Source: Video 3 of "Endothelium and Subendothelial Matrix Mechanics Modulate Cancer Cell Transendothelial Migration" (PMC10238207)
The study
The authors culture a monolayer of human endothelial cells (HUVECs) on a thin collagen gel, add MDA-MB-231 breast cancer cells on top, and film them live to measure cell shape and forces. They compare gels of different stiffness and porosity, a longer endothelial culture, and RhoA knockdown in the endothelium.

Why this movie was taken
It appears to be one of five movies of tumour cells on the endothelium, used to track collagen displacement. Which gel or treatment it shows is not stated, so this is unsure. Green is LifeAct-GFP (F-actin) in tumour cells, magenta is LifeAct-mCherry (F-actin) in endothelial cells, red is TAMRA-stained collagen. Confocal z-stacks, 60x objective. The large panel is an xy view; the right and bottom panels are side views, with collagen to the right and at the bottom respectively. White lines appear to mark the section positions. Printed clock 0 to 330 min, 12 frames, so about 30 min apart. No scale bar.

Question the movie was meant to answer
How do the shape and position of the tumour cells, the endothelium and the collagen change over time, if at all?

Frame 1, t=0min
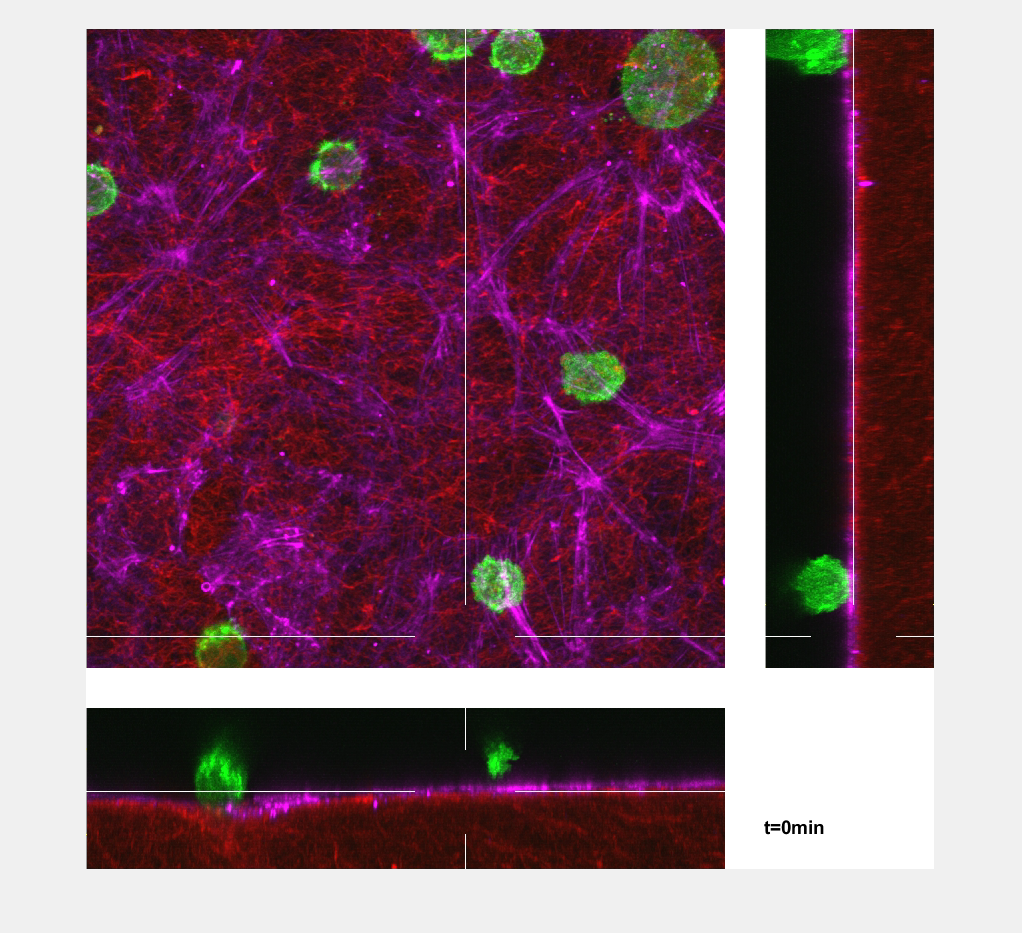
Three layers interact here. HUVECs form a thin sheet gripping a fibrous collagen gel, and MDA-MB-231 cells have been placed on top. Endothelial stress fibres carry RhoA-driven myosin tension to neighbouring cells through junctions and to collagen through adhesions, so the sheet is both a barrier and a contractile skin. In other systems, a tumour cell crosses such a layer by adhering, probing with actin protrusions, opening a gap, usually at a junction, and spreading on the matrix below. The experiment asks whether the layers change shape and position together, with collagen displacement as the readout of force.

At the start most tumour cells are still round, with LifeAct concentrated in a rough, blebby or ruffled cortex and no long protrusions, as expected of cells that have attached but barely spread. In the side views most of their bodies stand above the endothelium. The HUVECs are already under tension, probably, since their F-actin forms long bundles and star-like foci, one bundle passing beneath a tumour cell. The sheet lies flat on the collagen except near the lower-left tumour cell, whose base sits in a shallow dip with little endothelial actin directly beneath it. That could be early indentation, a gap, or pre-existing unevenness; one frame cannot tell.

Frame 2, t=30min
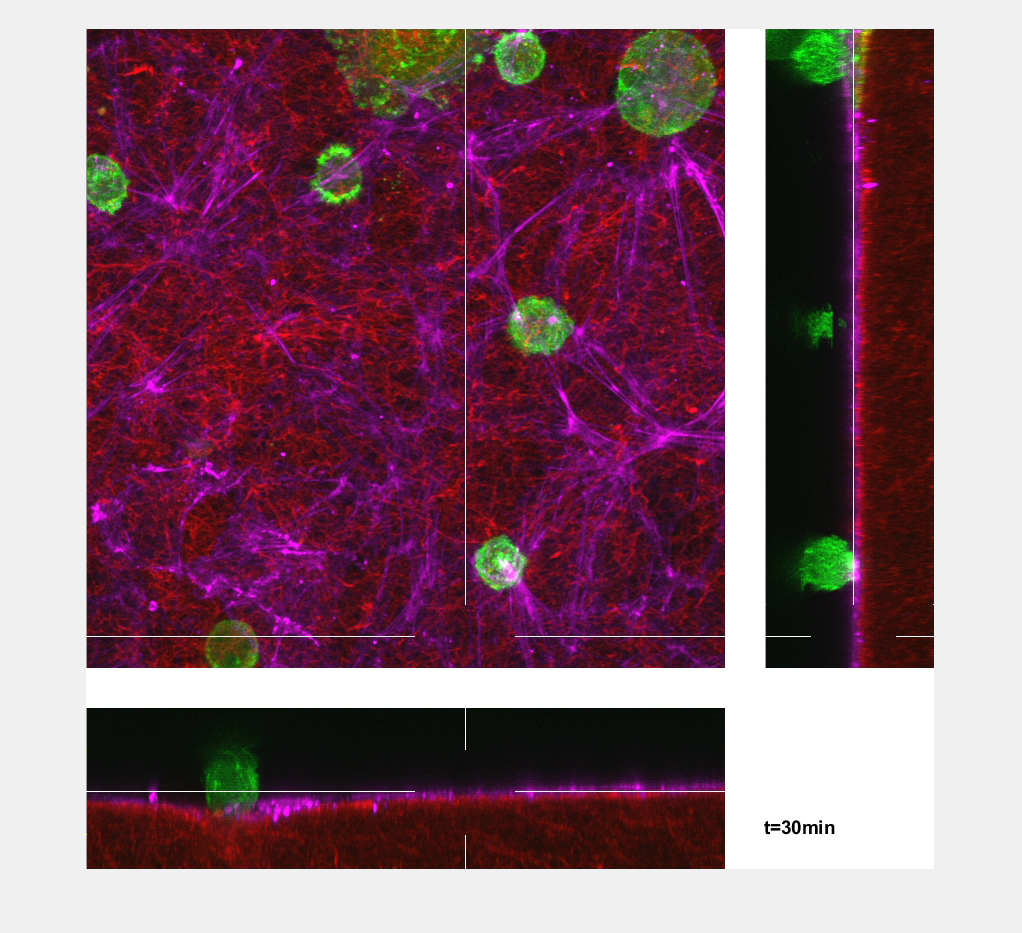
One tumour cell has gone from perching to spreading, while the others remain rounded. At the upper edge of the field, a tumour cell now covers a broad area with patchy, thin LifeAct. In the side view, its actin forms a flat layer against the collagen, roughly level with or below the endothelial sheet. This suggests it has found or opened a gap and is flattening on the matrix, probably through integrin adhesion and actin-driven protrusion. It was partly out of view at the start, so the crossing itself was not seen.

The HUVEC sheet is remodelling too: some star-like actin foci disperse while others form, consistent with shifting actomyosin tension. The central tumour cell has moved about one diameter, either crawling or carried by the endothelium. Endothelial actin concentrates beneath the lower tumour cell, perhaps a local response to contact. The lower-left cell has a smoother cortex but its dip is little changed, so active indentation remains unproven.

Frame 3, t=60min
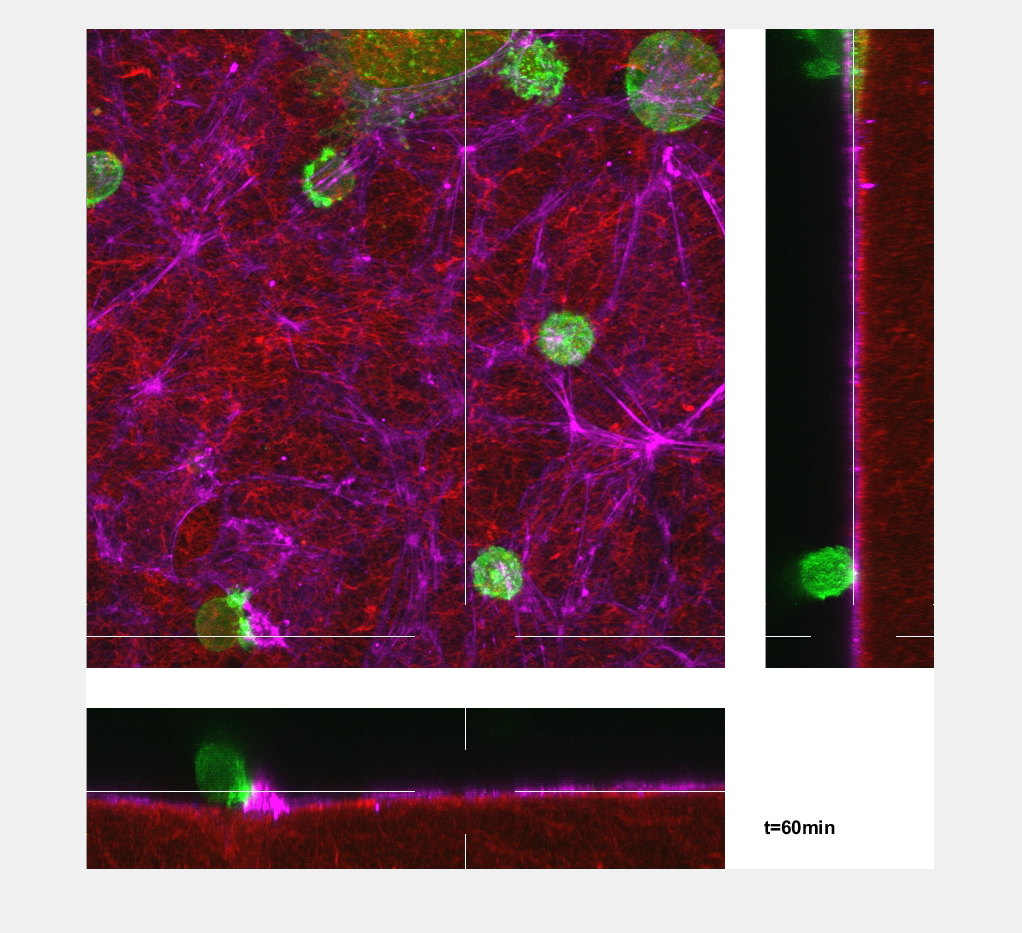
The lower-left tumour cell has polarised toward the endothelium, and the endothelium beside it is contracting or retracting. Its LifeAct, spread around the cortex at 30 min, now concentrates on the side facing a dense, knobbly endothelial actin mass. In the side view, the tumour cell tilts with an actin-rich foot against that mass, which rises above the sheet. The HUVEC has probably pulled in its edge through actomyosin contraction, although blebbing or injury could look similar. Nearby, an oval patch of collagen carries almost no endothelial actin. It has been there since the start and now has a sharper actin border, so it is probably a standing gap or a very actin-poor part of a HUVEC, not something this tumour cell opened.

The upper tumour cell's smooth, spread region is now bounded by a curved endothelial actin cable, with ragged tumour protrusions beyond it. In the side view its actin lies at the collagen surface under an apparently continuous HUVEC layer, strengthening the case for spreading beneath the rim.

The central cell shifts again but stays round. The collagen dip barely changes, so visible endothelial remodelling is outpacing matrix deformation.

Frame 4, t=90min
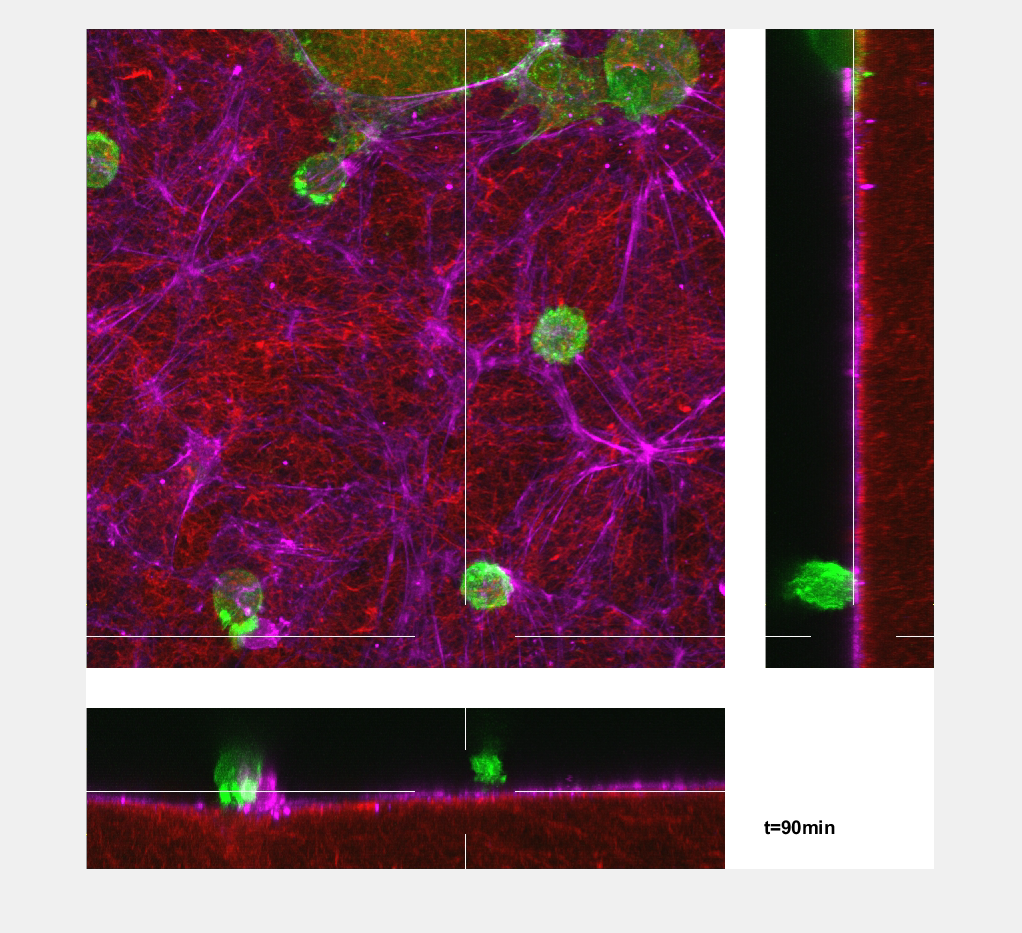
Tumour cell spreading is now concentrated around the opening at the upper edge. The smaller neighbouring cell, rounded and ruffled at 60 min, has flattened and sent out pointed LifeAct protrusions, and another small cell now reaches toward the rim through a narrow actin-rich neck. The exposed matrix or altered tension there probably favours adhesion, though chance timing is possible. Endothelial actin along the rim is smoother and thicker, like a contractile cable under load. In the side view, tumour actin lies on the collagen side of this thickened edge, strengthening the case for spreading beneath it.

The lower-left cell's actin-rich foot has swung around its base but still abuts the endothelial mass, which shrinks in outline as it rises, so contact persists while polarity changes. The oval collagen patch nearby keeps almost no endothelial actin, so it is a stable feature, yet the tumour cell about one diameter away does not spread into it.

The lower tumour cell remains above the sheet, elongated vertically, while endothelial bundles converge at its side. The dip under the lower-left cell hardly changes, but near the central cell collagen just below the endothelium starts to brighten, an early sign that fibres may be gathering there.

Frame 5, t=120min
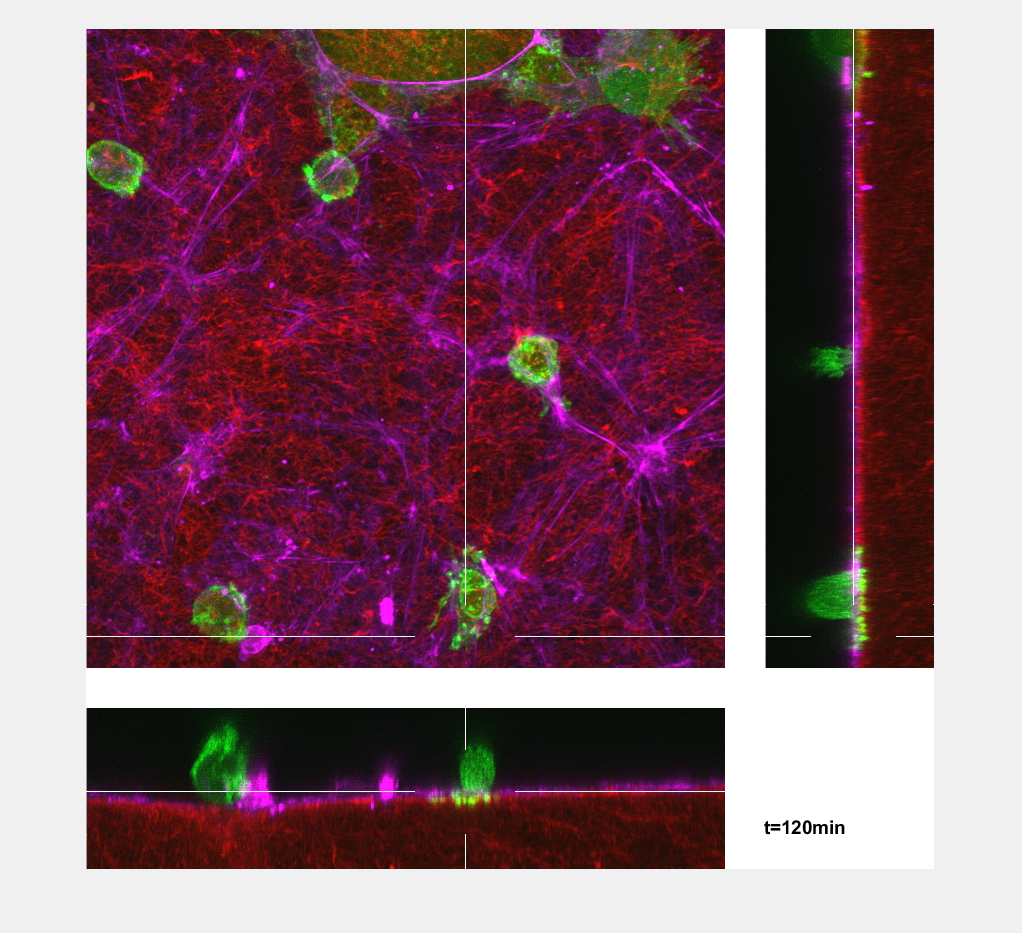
The lower tumour cell, which at 90 min was still perched above the sheet, is now breaching the endothelium. Its rounded body remains on top, but LifeAct-rich protrusions and spots spread from its base. In both side views these lie level with or below the endothelial actin, against the collagen and wider than the body. It has probably slipped feet through a small opening and is anchoring them to the matrix before moving its body through. The endothelial actin beside it has condensed into short, dense bundles, so local retraction may have opened the path, or the tumour cell may have pushed it aside.

The central cell may be starting the same: small LifeAct projections emerge on either side of an endothelial bundle, though their depth is unclear. At the upper opening, a taut HUVEC strand divides the spread tumour area into a large and a small patch, and the big disc-shaped tumour cell nearby, smooth until 60 min, now sends out a spiky fringe and long arms.

The lower-left cell differs, losing its actin-rich foot and standing tall as the adjacent endothelial mass rounds up. A second, compact HUVEC body also rounds up away from any tumour cell, so rounding does not require visible contact. The collagen near the central cell stays brighter, but no deep indentation forms under the breaching cell.

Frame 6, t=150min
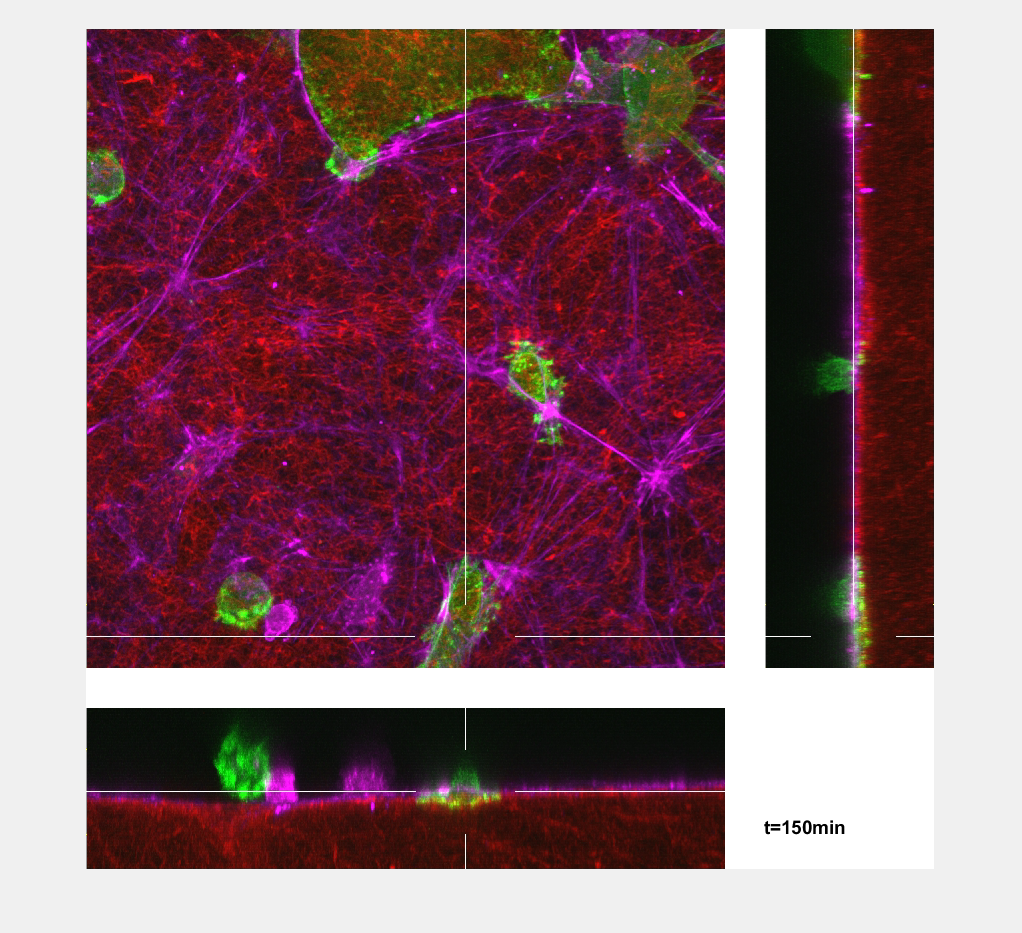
The lower tumour cell is now moving its body through the breach it began at 120 min. Its tall body has sunk to a low mound, while its LifeAct has widened into a flat, fringed layer reaching about a fifth of a rounded cell's diameter below the endothelium, so the foot presses into the gel surface or penetrates it. Endothelial actin lies along one flank and, in the side view, above part of this layer, so the cell is probably wedging beneath the HUVEC edge as matrix adhesions pull it flat.

The central cell is following: LifeAct protrusions emerge on both sides of a tensed endothelial focus and now reach the collagen surface in the side view, beside the patch of brightened collagen.

The upper opening has enlarged abruptly. The HUVEC strand that crossed the spread area has gone, and in the side view the rim has drawn back from about half to about 1.4 rounded-cell diameters from the edge of the field. The strand probably snapped or recoiled, letting the two tumour patches join; the small necked cell is reduced to a ruffled remnant at the rim.

The lower-left tumour cell stays tall and shifts together with the rounded endothelial mass, suggesting they adhere. The compact HUVEC body seen away from tumour cells has broadened into a dome.

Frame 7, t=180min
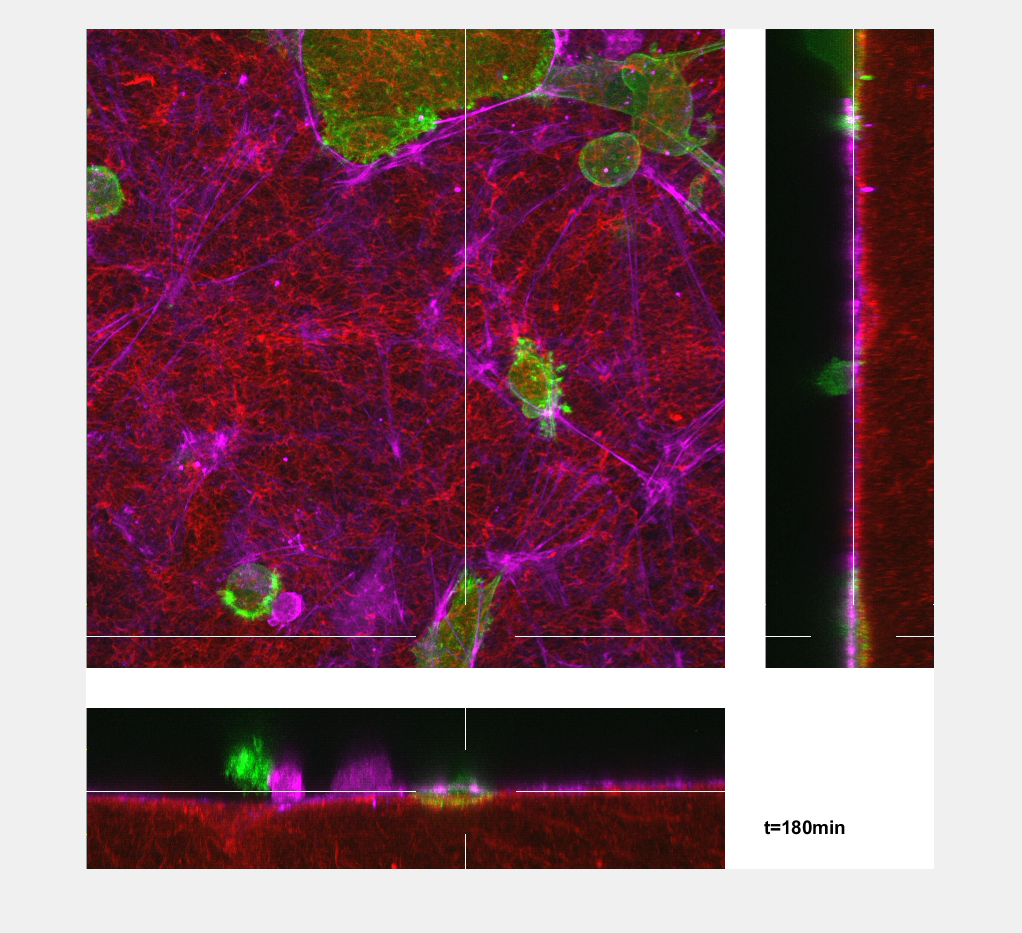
The collagen is now being drawn together. Fibres on all sides move toward a patch beside the central cell, by about a twentieth of a rounded tumour cell's diameter on average in 30 min, and the patch brightens and thickens beneath the endothelium in the side view. It lies near the central tumour cell's feet and a cluster of HUVEC bundles, so either could be pulling.

The lower tumour cell has moved most of its body into the breach. The mound seen at 150 min has almost gone, and its LifeAct forms a thin lens set slightly into the collagen, below endothelial actin that sits on both flanks and partly crosses over it. The HUVECs may be re-covering the cell. Its fringed margin has smoothed and a point reaches toward a tightened endothelial focus, suggesting a change from probing to settled spreading.

The central cell's protrusions still straddle the endothelial bundle, but its body remains above the sheet, beside a small new bulge.

At the upper opening, the rim curves sharply between the large spread cell and its disc-shaped neighbour. Beside that neighbour, a smooth round tumour body appears, either a large bleb or another cell. The lower-left tumour cell still moves with the rounded endothelial mass, while the HUVEC dome nearby broadens.

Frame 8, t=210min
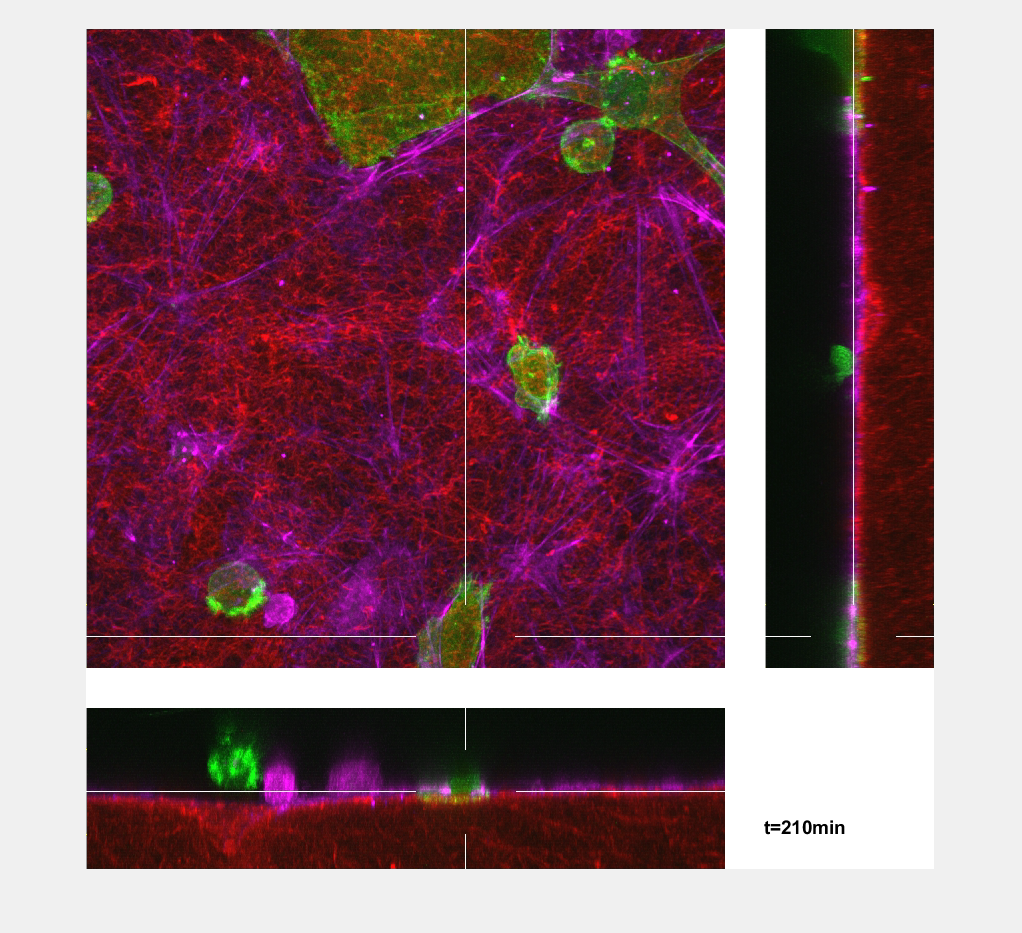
Collagen keeps gathering beside the central cell at the same pace, with fibres drawn in from nearly all sides, and the brightened patch now bows into the gel under the endothelium. This is the clearest matrix deformation so far.

The lower tumour cell has not settled under the endothelium. Its LifeAct still meets the collagen, but its body stands between two endothelial edges that at 180 min were partly bridged over it, so my re-covering reading was premature. Its body is barely taller than at 180 min, while the LifeAct below the sheet weakens. The endothelial focus at its tip has loosened and the cell's pointed extension has gone, so the HUVEC edges may be parting, or its adhesions may have weakened.

The endothelial cable running from the central cell has also largely faded, suggesting local tension release. That cell has retracted its lower protrusions into rounded lobes, with no foot at the collagen in the side view: its attempt is stalling.

The upper neighbour has pulled into concave arcs between long arms, as a contractile cell strung between adhesions does, while the large spread cell's margin straightens.

The lower-left tumour cell keeps a LifeAct crescent and parts slightly from the endothelial mass, weakening the case for firm adhesion.

